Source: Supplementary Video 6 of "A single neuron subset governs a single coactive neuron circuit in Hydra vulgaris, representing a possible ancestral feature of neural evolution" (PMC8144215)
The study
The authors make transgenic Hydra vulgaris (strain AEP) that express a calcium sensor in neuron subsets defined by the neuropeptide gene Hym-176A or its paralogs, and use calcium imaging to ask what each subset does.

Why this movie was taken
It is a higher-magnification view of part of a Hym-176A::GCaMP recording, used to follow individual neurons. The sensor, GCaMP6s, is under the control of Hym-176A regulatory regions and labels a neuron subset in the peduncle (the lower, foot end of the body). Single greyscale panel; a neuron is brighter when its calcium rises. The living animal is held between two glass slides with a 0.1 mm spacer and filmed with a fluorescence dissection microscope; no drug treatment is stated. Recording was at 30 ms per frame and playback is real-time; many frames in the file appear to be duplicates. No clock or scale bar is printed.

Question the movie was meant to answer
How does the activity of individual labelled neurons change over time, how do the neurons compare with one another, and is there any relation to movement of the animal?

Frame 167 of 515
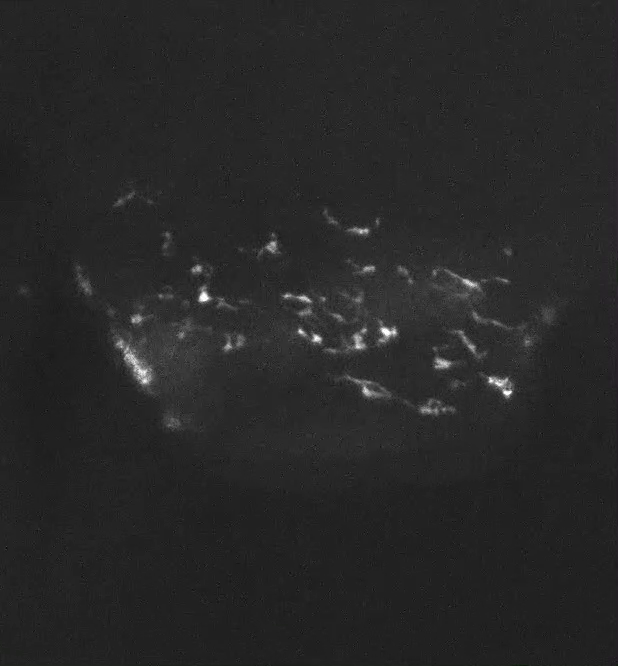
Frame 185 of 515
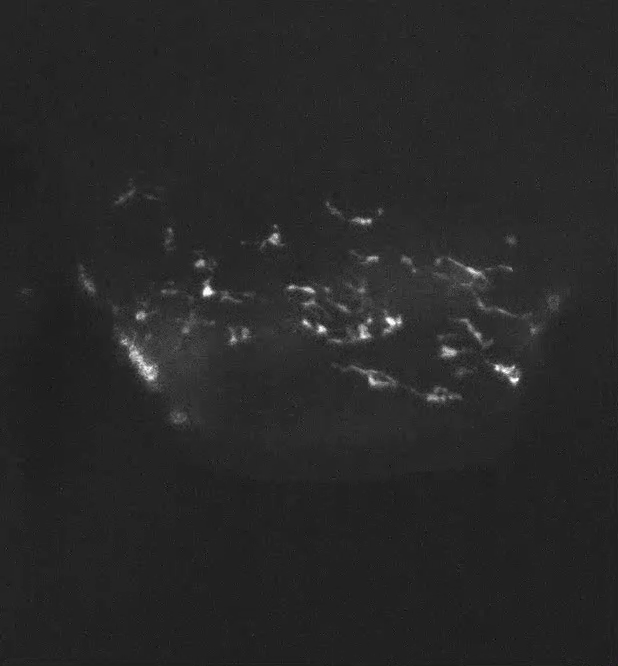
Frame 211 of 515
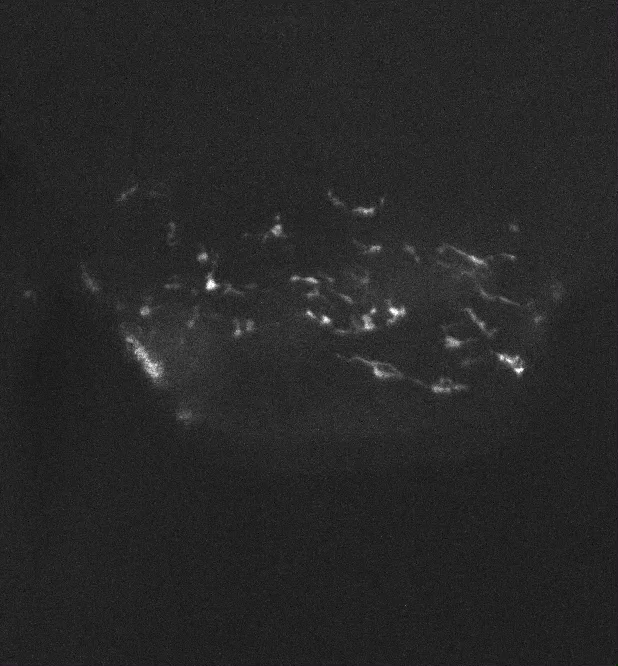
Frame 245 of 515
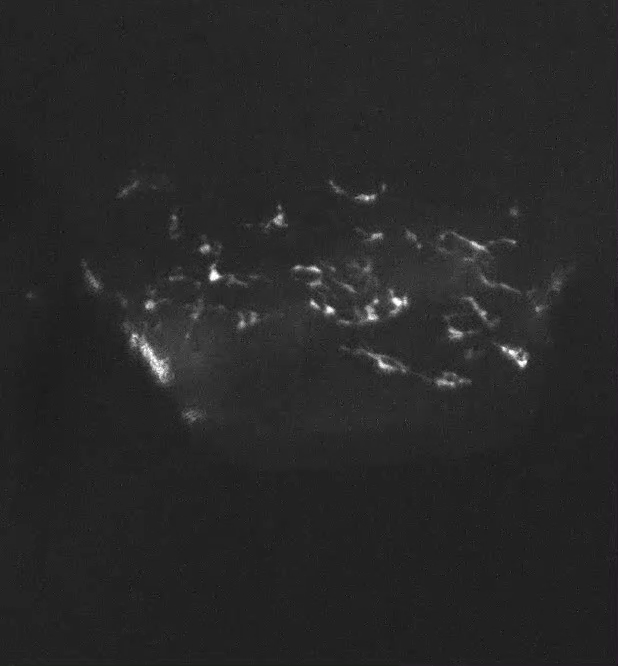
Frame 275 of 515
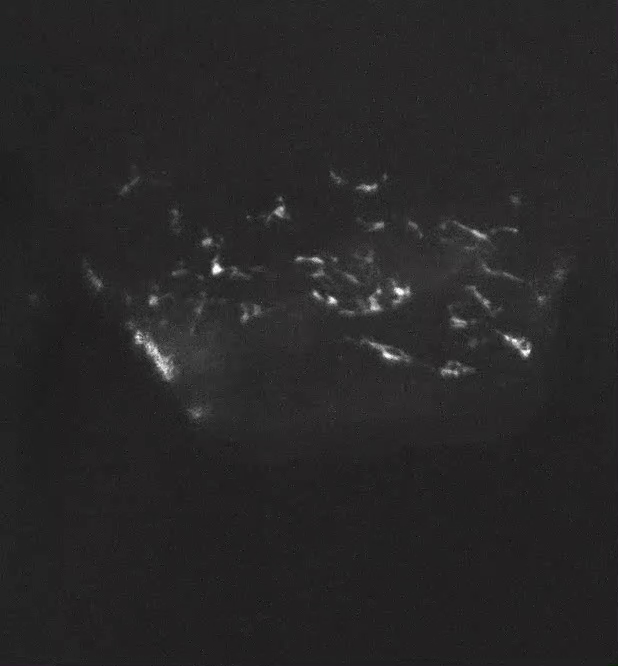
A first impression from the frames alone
Each shared burst interrupts an elongation already in progress, so the neurons act as a repeating brake. In the frames, the last four synchronous calcium rises (onsets near 161, 229, 314 and 419) arrive while the stalk is lengthening at 7-8% per second. Lengthening stops within about a quarter of a second and resumes as calcium falls. The same net does not start the elongation. Hym-176 peptide is known to contract peduncle ectodermal muscle. I infer that each burst renews longitudinal tension, which decays between bursts, so elongation proceeds in steps. This is a different role from simply driving a contraction: late bursts would control how fast a contracted animal is released.

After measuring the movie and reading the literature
Each nerve burst briefly halts Hydra foot lengthening
In one Hydra stretching out after a contraction, each of four shared flashes of its foot nerve cells was accompanied by a stop in lengthening for about a second, which the source paper already plots and reads as a contraction pulse.

What was not tested comes first. Nobody silenced these neurons, imaged muscle in this animal, or repeated the measurement in many animals, and I cannot. So nothing here shows that the neurons cause the stops.

What is seen. The foot end of one Hydra is stretching out after a contraction burst. Six calcium rises occur, each in 56-61 of 61 tracked cells. Before the last four, the central and right tissue lengthens at about 7-8% per second. At 4 of 4 the lengthening falls to zero in 0.2-0.33 s and returns after about a second. The only six marked dips in the movie follow the six rises, and random placement never matches the drop. The first reader saw this correctly.

What it means. The foot was nearly still at the first two bursts, and they too drove the rate below zero. An ordinary contraction pulse overriding recovery explains all six; a separate brake is not needed. Several results limit this. Clear re-shortening is mostly on the right; the left 17 cells barely reverse. A constant pulse added to recovery does not fit, because the drop more than doubles while calcium amplitude hardly changes; the rate looks reset instead. That leaves some room for braking. But after the last burst the same foot lengthens smoothly and no faster, and slows with no parent burst. Slowing and calcium start within 1.5 frames of each other, in either order. The body circuit fires along with the foot circuit, and an attached foot can lengthen after spikes.

Does it repeat? Movie 1 shows the same events, so it is a check and not a repeat. In Movie 7, two of four bursts arrive during lengthening, but whether they stop it depends on the body axis chosen, and one dip has no burst. Movie 9 could not be tracked. Under procaine, calcium bursts continue with little strain, though tracking was weak.

Is it new? The trace is not. Figure 2A of the source paper plots this movie as a staircase with a step at each spike, and Figures 2G and 2J show late notches in two other lines. The paper names them starts of contraction, follows 24 of 27 excitations by contraction, and also reports contractions without excitation and one excitation without contraction. Supplementary Figure S2A shows the calcium only. What remains is a rate measurement from four late bursts in one animal, and the remark that they interrupt elongation.

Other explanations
(1) Late bursts have a separate braking or stiffening role: about 10%. For: 4 of 4 stops; rate reset rather than constant decrement. Against: early bursts (2 of 2) also drive the rate negative; lengthening after the last burst is smooth but not faster; in Fig. 4A an attached foot lengthens after spikes. (2) The body circuit, firing with the foot circuit, does the pulling: about 15% as sole driver, compatible with the best account as a contributor. For: synchrony after the first spike; uneven response, right side stronger. Against: foot-only first spike contracts the foot 2-4 times more than the body. (3) Stretch triggers the burst: about 5% (can coexist with others). For: 4 of 6 bursts follow fast lengthening. Against: 2 of 6 do not; Movie 1 lengthens for seconds with no parent burst. (4) Tracking or brightness artefact: <2%. All three cell groups slow at all six bursts.

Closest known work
Nearest: PMC8144215 (source, opened): same movie, same staircase in Fig. 2A, read as contraction following each spike; it lacks strain rates and any remark that late pulses interrupt elongation. That description is all that is left as new. PMC7452734 (passages opened): CB circuit for contraction, RP1 for elongation; no burst-by-burst strain in those passages. PMC11452936 (passages opened): ec5 peduncle neurons belong to the CB circuit; about regeneration. PMC8324302 (passages opened): contraction pulses in mechanosensory response; body length judged unreliable there. PMC10396340 (passages opened): contraction followed by slow re-extension; the passages track no neurons. PMC4346854: opened, no match for 'Hym-176', so the peptide claim was not checked in print.

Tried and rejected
Keyframe noise as cause. Calcium leading the mechanics: not resolved here (-1.5 to +1.5 frames). My earlier constant-decrement (additive) model: not supported, since the drop varies 4.3 to 11.3 %/s at similar calcium amplitude. My earlier claim that late bursts re-shorten the whole foot: narrowed, the left 17 cells barely reverse. My earlier count of Movie 1 as a repeat: withdrawn, same events. My earlier clean reading of Movie 7: depends on the chosen axis. Small late calcium bumps in Movie 1 at frames 280, 315, 350 belong to the bud (+6 to +8, parent -2.4 to +0.8); the bump near 255 could not be assigned.

